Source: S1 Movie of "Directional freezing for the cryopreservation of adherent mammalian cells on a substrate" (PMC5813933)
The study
The authors built computer-controlled cooling stages to freeze epithelial cell layers while still attached to glass coverslips, and test how freezing speed, later cooling rate and DMSO concentration affect the cells after thawing.

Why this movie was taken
It records the directional freezing step itself. Rat intestinal epithelial IEC-18 cells on a glass coverslip are in culture medium with 10% v/v DMSO. The coverslip is moved at 30 µm/s (equivalent to 3.8°C/min) across a 2 mm slit from a warmer to a colder thermal block, after ice was seeded from a frozen water drop; the camera does not move. Single greyscale view, 10x, no fluorescent marker mentioned. Printed below the image are a clock (45:47 to 46:17, read as min:s, so about 30 s over 300 frames), T1 (about -7°C) and T2 (about -1°C), presumably the two block temperatures, the speed (0.03 mm/s) and a temperature ramp (0.00°C/s). The grey blocks at lower left are not explained. Scale bar 100 µm.

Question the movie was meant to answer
What do the ice and its front look like, and how do they behave over time, as adherent cells are moved through the temperature gradient at this speed?

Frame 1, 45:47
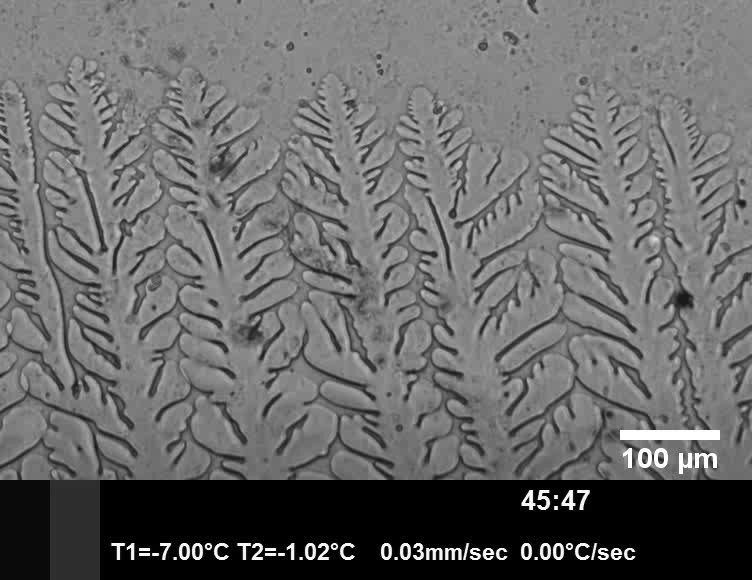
The system is a layer of rat intestinal epithelial cells (IEC-18) attached to glass, in medium with 10% DMSO, as extracellular ice advances over it. The growing ice excludes most DMSO and salt, which concentrate in the remaining liquid. In other mammalian cells, that concentrated liquid draws water out; cooling too fast for this dehydration risks ice inside the cell, while prolonged exposure to concentrated solute is toxic [PMC8594829]. DMSO, which enters cells, moderates these risks. Moving the coverslip at a fixed speed through a fixed gradient tests what ice structure, and so what local environment, the cells meet.

Here the seeded ice is already growing as dendrites, with tips roughly 70–180 µm apart pointing into unfrozen medium on the presumably warmer side. This branched front is expected when rejected solute piles up ahead of the ice and makes a flat interface unstable. Behind the tips, side branches widen and nearly meet, leaving narrow channels, outlined by refraction, that probably hold concentrated liquid. Cell outlines are barely visible at this magnification. In the study's 20x companion movie, faint outlines of closely packed cells, each roughly 15 µm across, fill the unfrozen medium, so the smooth areas here are probably cell layer too, and the dark specks may be debris or dead cells on it. Neither shrinkage nor intracellular ice can be judged yet.

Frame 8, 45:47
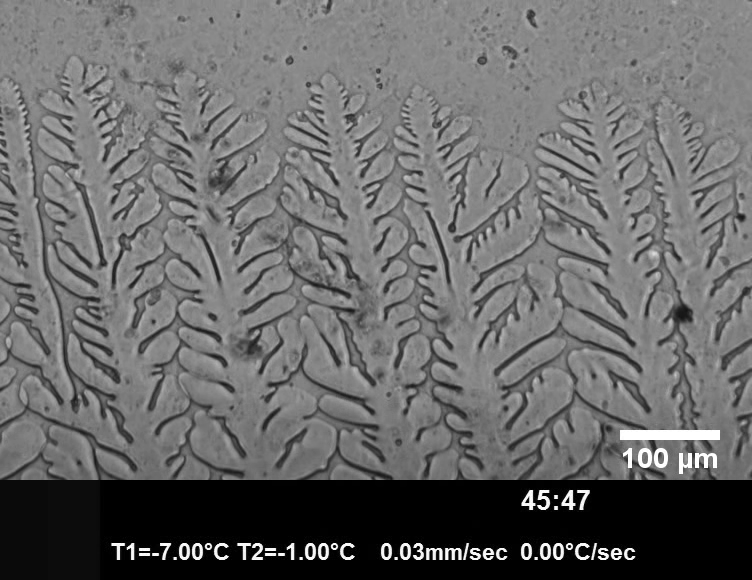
The ice is keeping pace with the moving substrate. Specks both ahead of and within the ice shift together by about 14 µm toward the colder side, while the leading dendrite tips hold nearly still in the camera's view. The tips are therefore growing into fresh medium about as fast as the glass is pulled back. By the printed clock and scale bar that is near 20 µm/s, less than the nominal 30. They probably sit near the isotherm where the local undercooling sustains that growth rate, and both block readings are essentially steady.

The fan-shaped branch between two leading dendrites falls back relative to their tips but spreads outward, probably slowed by DMSO and salt its neighbours reject. Deeper channels mostly travel with the glass and keep their shape, so the tip region is laying down most of the new architecture. Specks at the front are passed over rather than pushed ahead, as expected if they are attached. No cell shrinkage or sudden darkening is discernible, so the cells' own response remains unresolved.

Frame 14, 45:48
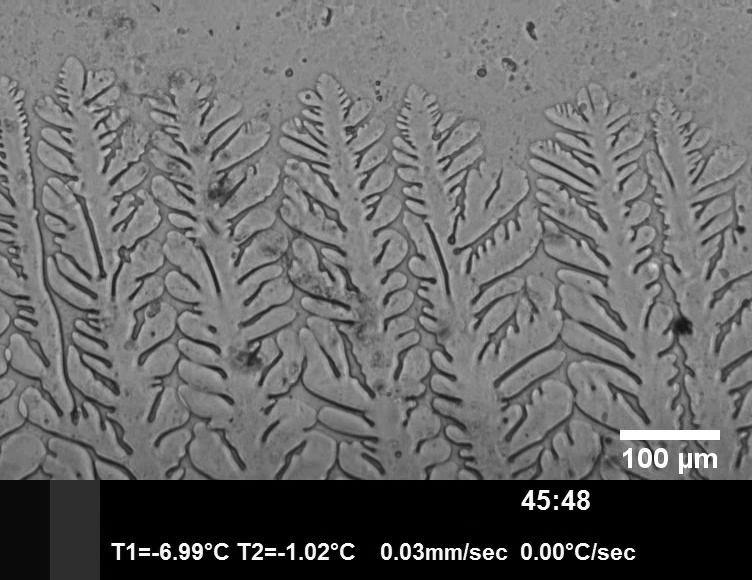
Ice growth still balances the pull of the stage, and competition for undercooled, solute-poor liquid is now deciding which branches survive. The glass carries its specks another roughly 12 µm toward the colder side, while most leading tips hold position, so they have extended about that far into fresh medium. The fan-shaped branch instead slips back almost as far as the glass, so its forward growth has nearly stalled. Neighbouring side branches spread sideways across the gap beside and ahead of it, probably enriching the liquid there in DMSO and salt and lowering its freezing point.

One leading tip grows over a grainy patch that lay just ahead of it; its apex shifts sideways and looks less regular, perhaps an early split, though whether the patch caused this is uncertain. On the far side of the fan, the apex of another trunk is clearly divided: a narrow groove, probably holding rejected solute, lengthens between two lobes.

Deeper channels stay open and mostly ride with the glass, suggesting that their liquid is near local equilibrium. Grainy patches within the ice, possibly cells, show no clear shrinkage or darkening.

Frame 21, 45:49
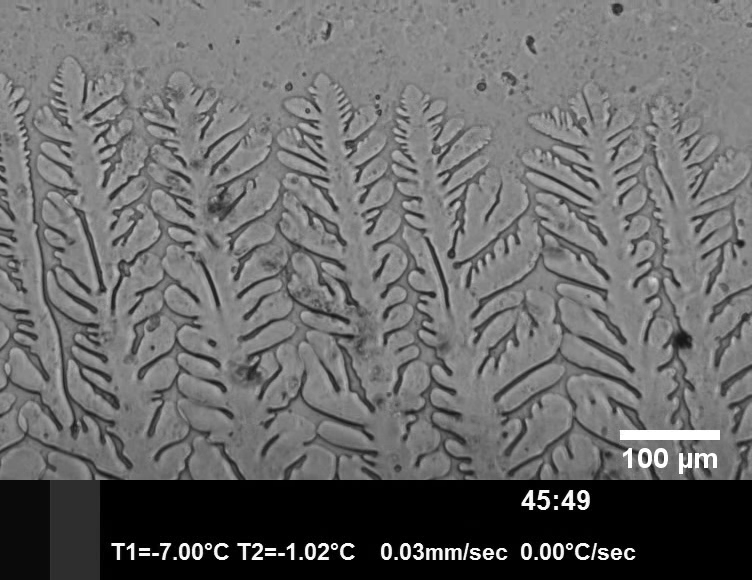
The ice still advances as fast as the glass is pulled back: attached specks move about 14 µm toward the colder side while the leading tips stay almost level. The tips also creep sideways by a few micrometres, all in the same direction and along the lean of their trunks. The dendrites therefore probably follow a crystal axis tilted to the temperature gradient, with their shared lean suggesting a common orientation inherited from the seed. In simulations of other freezing solutions, such misorientation also makes ice cells drift sideways [PMC10266019].

Neighbouring side branches are closing over the stalled fan-shaped branch, narrowing its opening to fresh medium and probably trapping liquid enriched in DMSO and salt. The tip that overgrew the grainy patch now has a more rounded, single apex, so the possible split noted earlier has not developed. The clearly divided trunk beyond the fan is settling on one leader: one lobe stays level while the other falls behind.

Deeper channels ride with the glass almost unchanged. At 3.8°C/min they cool only a few hundredths of a degree here, so little further freezing is expected. No cell shrinkage or darkening is discernible.

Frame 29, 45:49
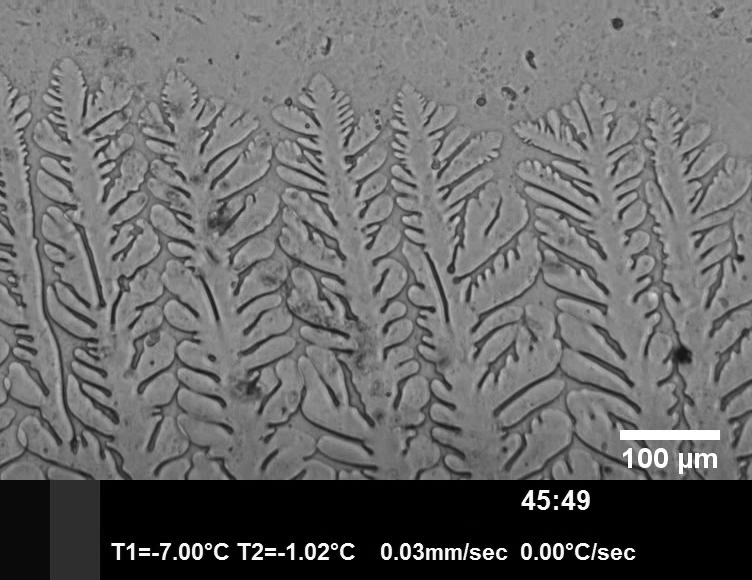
The dendrites are now nearly sealing the pocket around the stalled fan-shaped branch. The two side branches ahead of it grow obliquely toward each other, shrinking the gap between their ends from about 37 to 14 µm. The fan itself rides back with the glass, probably because liquid enriched in DMSO and salt leaves it little undercooling. Any attached cells inside would then sit in solution that can exchange only slowly with fresh medium.

The leading tips again offset the roughly 14 µm of substrate motion. The tip that overgrew the grainy patch has become narrower, with fine side branches, so any disturbance was temporary. In the trunk beyond the fan whose apex had divided, the losing lobe now trails well behind the leader and is becoming an ordinary side finger.

Deeper ice changes little beyond this transport, and its grainy patches show no discernible shrinkage or darkening.

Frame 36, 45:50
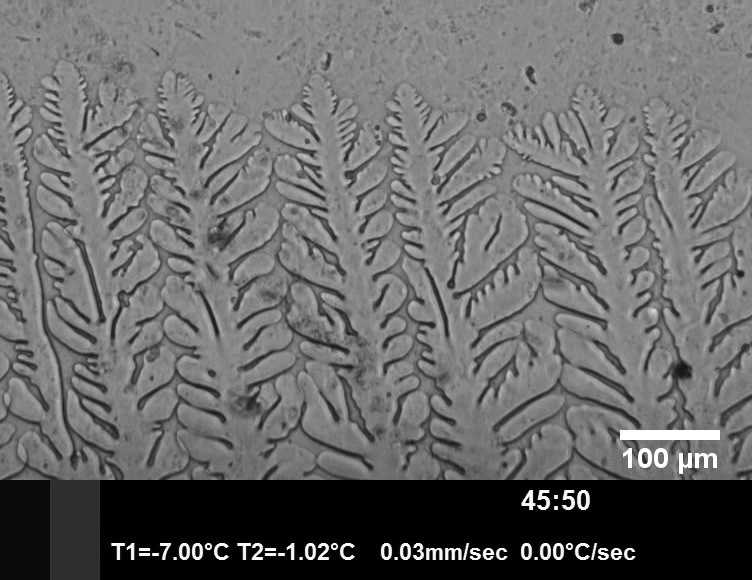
Side branches from neighbouring dendrites are turning the open spaces behind the front into a network of narrow liquid channels. The two ahead of the stalled fan-shaped branch have extended until their ends almost overlap, leaving only a thin strip of liquid rather than visibly fusing. Rejected DMSO and salt probably accumulate there and slow the final closure. A similar gap is narrowing between another pair of dendrites, so this closure is not peculiar to the fan. Cells beneath such spaces would probably lose easy exchange with fresh medium soon after the tips pass.

The leading tips again nearly offset about 15 µm of substrate motion, supporting steady growth. On the warmer side, a side branch is reaching a grainy patch that has ridden in on the glass without being pushed ahead.

Deeper channels keep their layout, and the grainy patches already within the ice show no discernible shrinkage or darkening, so the cells' response is still unresolved.

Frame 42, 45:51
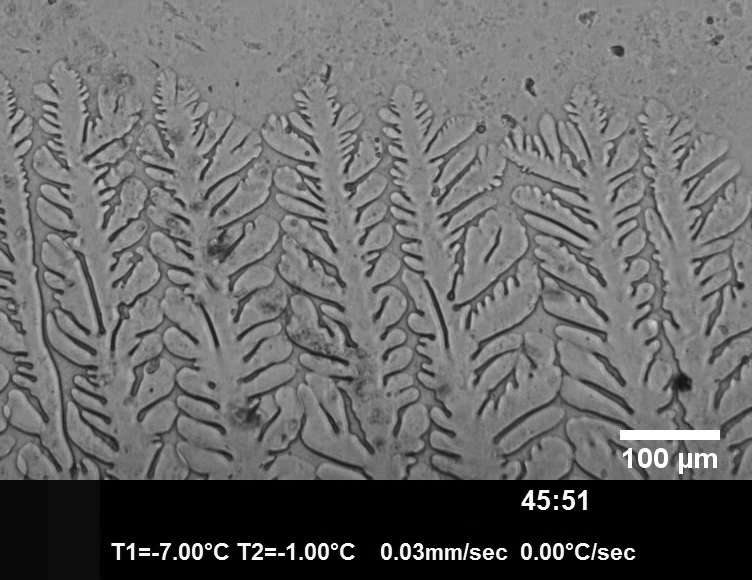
The oblique side branches are now branching again, filling the remaining liquid ahead of the stalled fan with smaller ice fingers. On the large branch leaning over it, several tertiary branchlets lengthen toward the warmer medium, probably because that side still offers fresher, less solute-rich liquid. The facing branch also becomes more lobed, but a narrow liquid strip persists between them, consistent with DMSO and salt resisting closure.

Leading tips again nearly offset about 12 µm of substrate motion. One meets a dark particle that keeps moving with the glass like its neighbours: the ice neither pushes nor dislodges it, so it is probably attached, although whether it is a cell or debris is unclear. Another speck reaches the end of a side branch without detectable pushing.

Behind the front, channels and grainy patches ride back with little change in shape or contrast. That suggests only slow local freezing there; individual cell outlines remain unresolved, so neither dehydration nor intracellular ice can be excluded.

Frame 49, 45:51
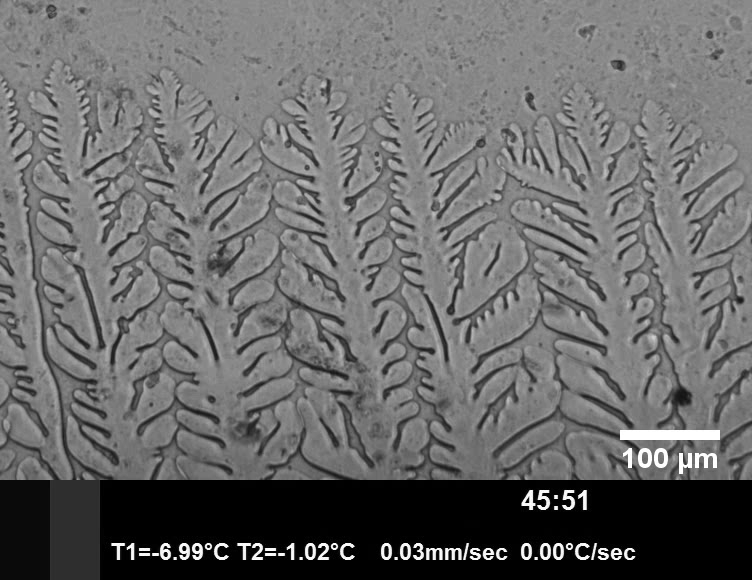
The ice is passing an attached particle without slowing. The leading dendrite that met the dark particle extends its apex past one side of it, so the particle now lies at the flank of the tip. This apex stays level within about 2 µm while the glass moves roughly 14 µm, just as the other leading tips do. The particle keeps riding with the glass like its neighbours, which strengthens the view that it is attached. The apex also grows over a finely grainy area beside the particle and looks blunter and more lobed, so the surface may alter the tip's shape, but it does not measurably hold back its growth.

Ahead of the stalled fan, the tertiary fingers keep reaching toward fresher medium and crowd a grainy clump, while a comb of small branchlets forms on the facing dendrite. The thin liquid strip between them remains open, probably because it is rich in DMSO and salt.

Deeper channels and grainy patches keep their form and darkness, so no cellular dehydration or intracellular ice can be identified.

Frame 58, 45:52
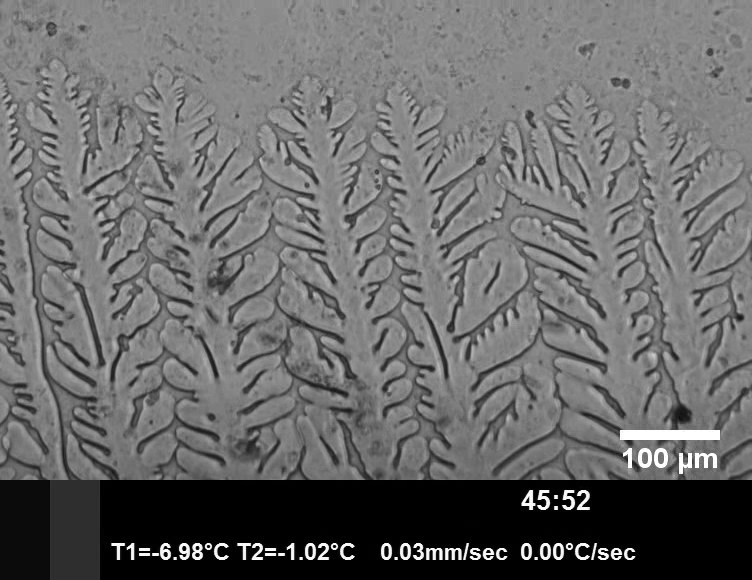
The ice front keeps its pace past the dark particle. The dendrite that met it again offsets the full substrate motion, roughly 17 µm here, like its neighbours. Its apex is now well beyond the particle, which rides back with the glass along the tip's flank, and ice closes around it from the trunk and a side branch. The obstacle therefore caused no measurable delay. A loose cell or fragment would probably have been pushed ahead, so attachment remains the likelier reading.

Beside the stalled fan, the short comb of branchlets lengthens into fingers that pass another attached speck. The facing fingers also extend and reach an elongated dark particle, without clearly pushing it. Both sets grow toward fresher medium, while the strip between the branches stays open, probably still protected by concentrated DMSO and salt.

Deeper channels and grainy patches mainly travel with the glass. No patch clearly shrinks or darkens, so the cells' osmotic response remains unresolved.

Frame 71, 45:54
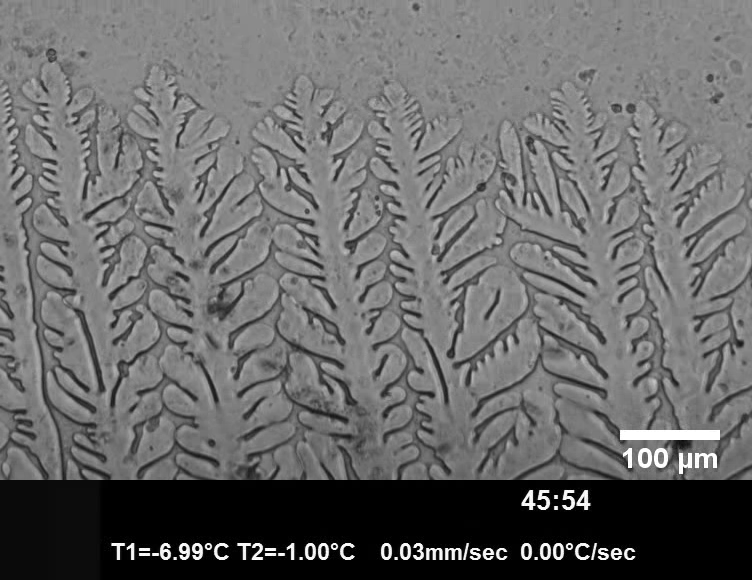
The ice front is in near-steady growth. Attached specks travel about 27 µm toward the colder side over this longer interval, yet all the main dendrite tips hold level, so they have extended about as far into fresh medium. This is still nearer 20 than 30 µm/s, judged by the clock and scale bar. The tips again drift sideways along their lean, supporting growth along a tilted crystal axis.

New specks are reaching the front: the first dendrite touches a small clump at its apex, and another tip arrives beside a dark cluster. Neither is visibly pushed ahead. Beside the stalled fan, one long finger keeps level with the main front and has passed the elongated particle, leaving it enclosed among ice fingers. Cells caught this way would probably face liquid enriched in DMSO and salt on all sides.

The older channels ride back unchanged, suggesting little local freezing, and the grainy patches within them neither shrink nor darken detectably.

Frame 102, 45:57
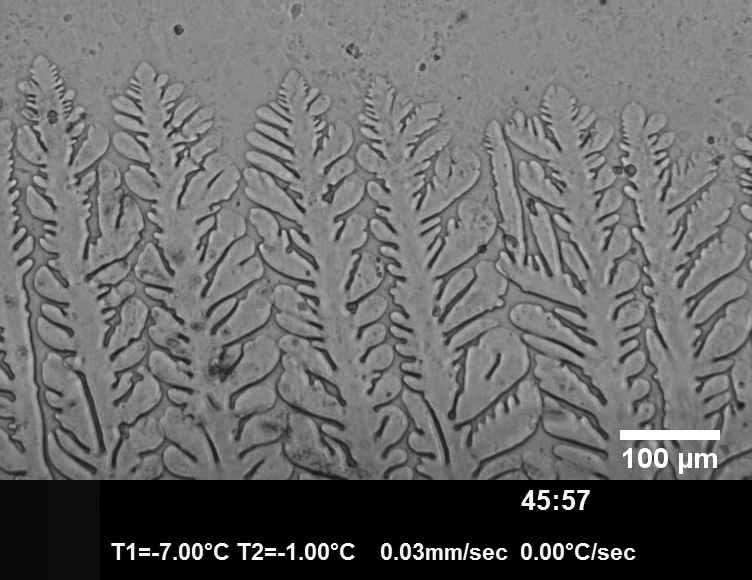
The ice front is still growing steadily, with leading dendrites screening weaker branches behind them. Attached specks ride about 60 µm toward the colder side in roughly 3 s, again near 20 rather than 30 µm/s, while the main tips hold level within a few micrometres. They drift about 12 µm along their lean, implying growth tilted some 11° from the pulling direction.

The small clump once at the first dendrite's apex is now about 60 µm behind it, overlapped by ice, and the dark cluster has passed into the channel between two trunks. Neither was pushed, so both are probably attached.

Beside the fan, one long finger keeps extending, but its neighbour has stalled and rides with the glass as new side branches spread ahead of it. That repeats the fan's fate, probably through rejected DMSO and salt.

Deeper channels, cooled by only about 0.2°C at the stated rate, stay open with little reshaping; grainy patches show no discernible shrinkage or darkening. The overgrown clump itself keeps its size and darkness.

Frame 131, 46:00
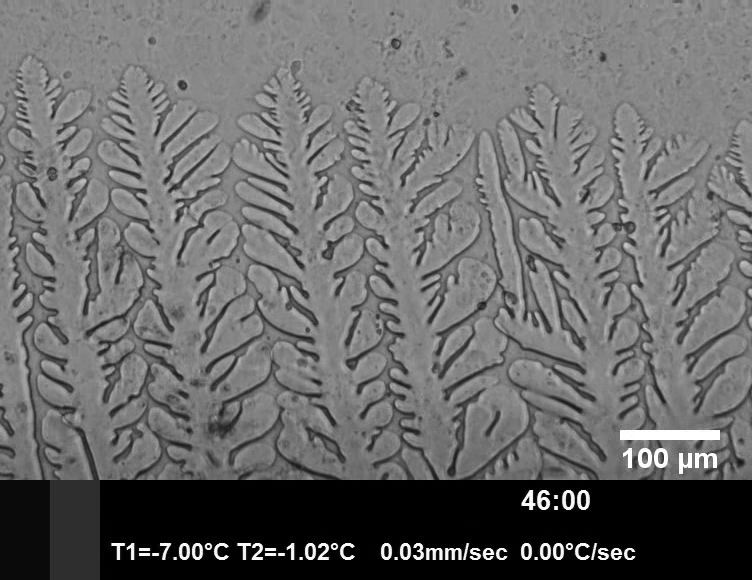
Competition within the ice is now catching up with the long finger beside the old fan. It extends about 48 µm while the glass carries attached specks about 55 µm toward the colder side, so its tip slips roughly 9 µm; the main tips hold nearly level. A side branch of one neighbouring dendrite nearly reaches its flank, and narrow side fingers crowd it from the other. The finger stays slender, almost without side branches, probably because these neighbours enrich the shared liquid in DMSO and salt. Its shorter companion remains stalled and rides with the glass.

The neighbouring trunk divides at its apex: a groove opens and lengthens, then one lobe falls roughly 20 µm behind the other, so the trunk keeps a single leader. The groove probably holds solute rejected by both lobes.

The main tips continue their sideways drift. One draws level with a speck beside its apex, while another has a dark cluster along its flank; neither is pushed ahead, again suggesting attachment.

Behind the front, channels persist, and the dark clump and grainy patches show no clear shrinkage or darkening. Without resolved cell outlines, this cannot exclude osmotic water loss.

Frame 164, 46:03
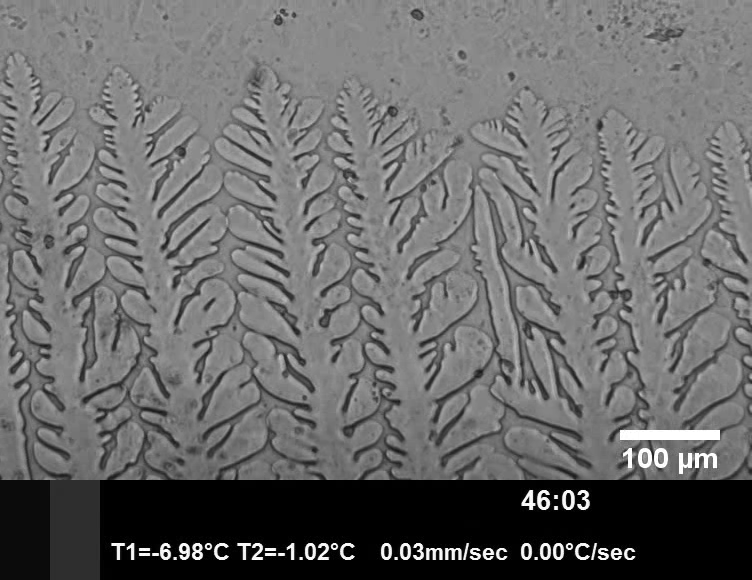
The long finger beside the old fan has lost the competition and is being sealed in, as the fan was. Attached specks ride about 66 µm toward the colder side, and the finger slips back about 55 µm, so it grew only about 11 µm, against roughly 48 µm in the previous interval. A side branch of the neighbouring dendrite has swept across ahead of it toward an opposing branch, probably leaving the finger in liquid too rich in DMSO and salt to freeze further.

In another gap, one branchlet turns toward fresher medium and nearly keeps pace with the front; it may become a new trunk if neighbours do not screen it. The main tips hold level and continue drifting along their lean. One overgrows a dark elongated patch without pushing it.

Farther back, opposing side branches touch or nearly touch, which would divide the liquid channels more finely. Fine teeth on older lobes shrink and the lobes become smoother, as expected if ice coarsens to reduce its surface, although the main channel layout persists. Grainy patches show no resolvable change, so cell dehydration remains untested.

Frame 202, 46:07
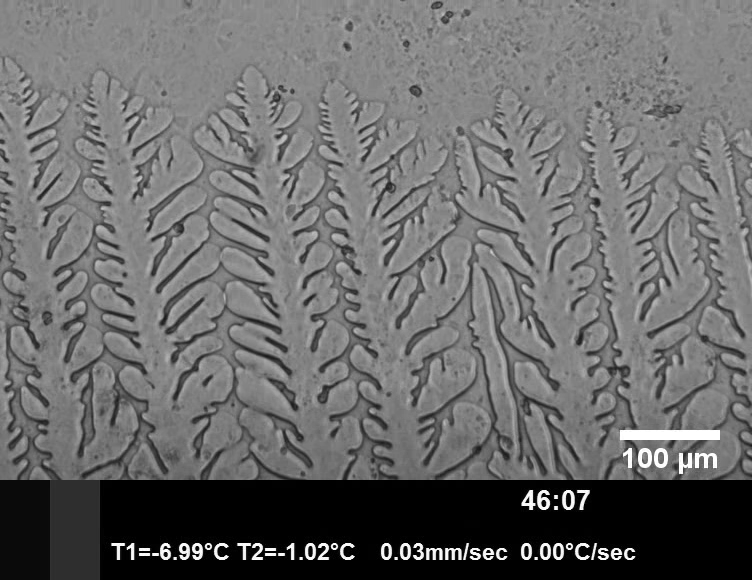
The ice array is replacing a lost trunk: a new branchlet now fills the gap where the long finger was sealed in. The side branch that swept across that gap has sent up an upright branchlet toward fresh medium. Its tip stays within about 10 µm of its starting level while attached specks ride about 75 µm toward the colder side, and it has just reached a speck without visibly pushing it. With no trunk left there, that liquid was probably still undercooled and poor in solute. The finger below grew only about 7 µm.

The candidate trunk noted earlier in another gap has failed: it slipped back about 62 µm as neighbouring branches spread across ahead of it.

The main tips hold level but drift about 17 µm sideways, again implying tilted growth. The dark patch overgrown earlier now lies well inside its trunk, still dark. Granules inside the ice lobes ride along unchanged, while older lobes go on losing their small teeth and rounding off, probably by coarsening. Cell dehydration or intracellular ice still cannot be judged.

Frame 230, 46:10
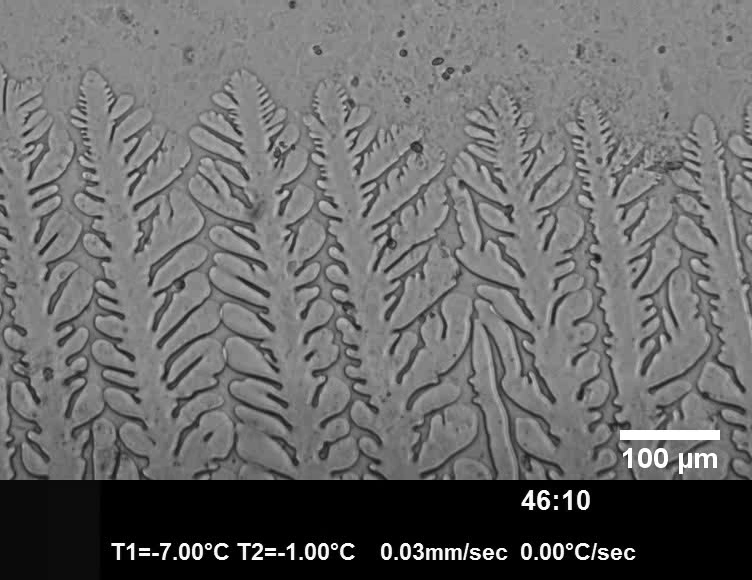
The gap left by the sealed finger is still without a trunk: the replacement branchlet described in the last note has failed too. Attached specks ride about 57 µm toward the colder side while its tip slips about 48 µm, so it grew only about 9 µm. Side branches from the dendrites on either side have extended across the space ahead of it, probably enriching that liquid in DMSO and salt. The established trunks thus keep their spacing by screening newcomers.

The main tips again hold nearly level and drift about 10 µm along their lean. The front is entering the grainy region. Side branches reach the large elongated dark patch and an isolated dark particle, and neither is visibly pushed, so both are probably attached, whether cells or debris. Cells there would soon be enclosed between ice and concentrated liquid.

Older channels hardly reshape, and the patches show no discernible shrinkage or new darkening, so the cells' response remains unresolved.

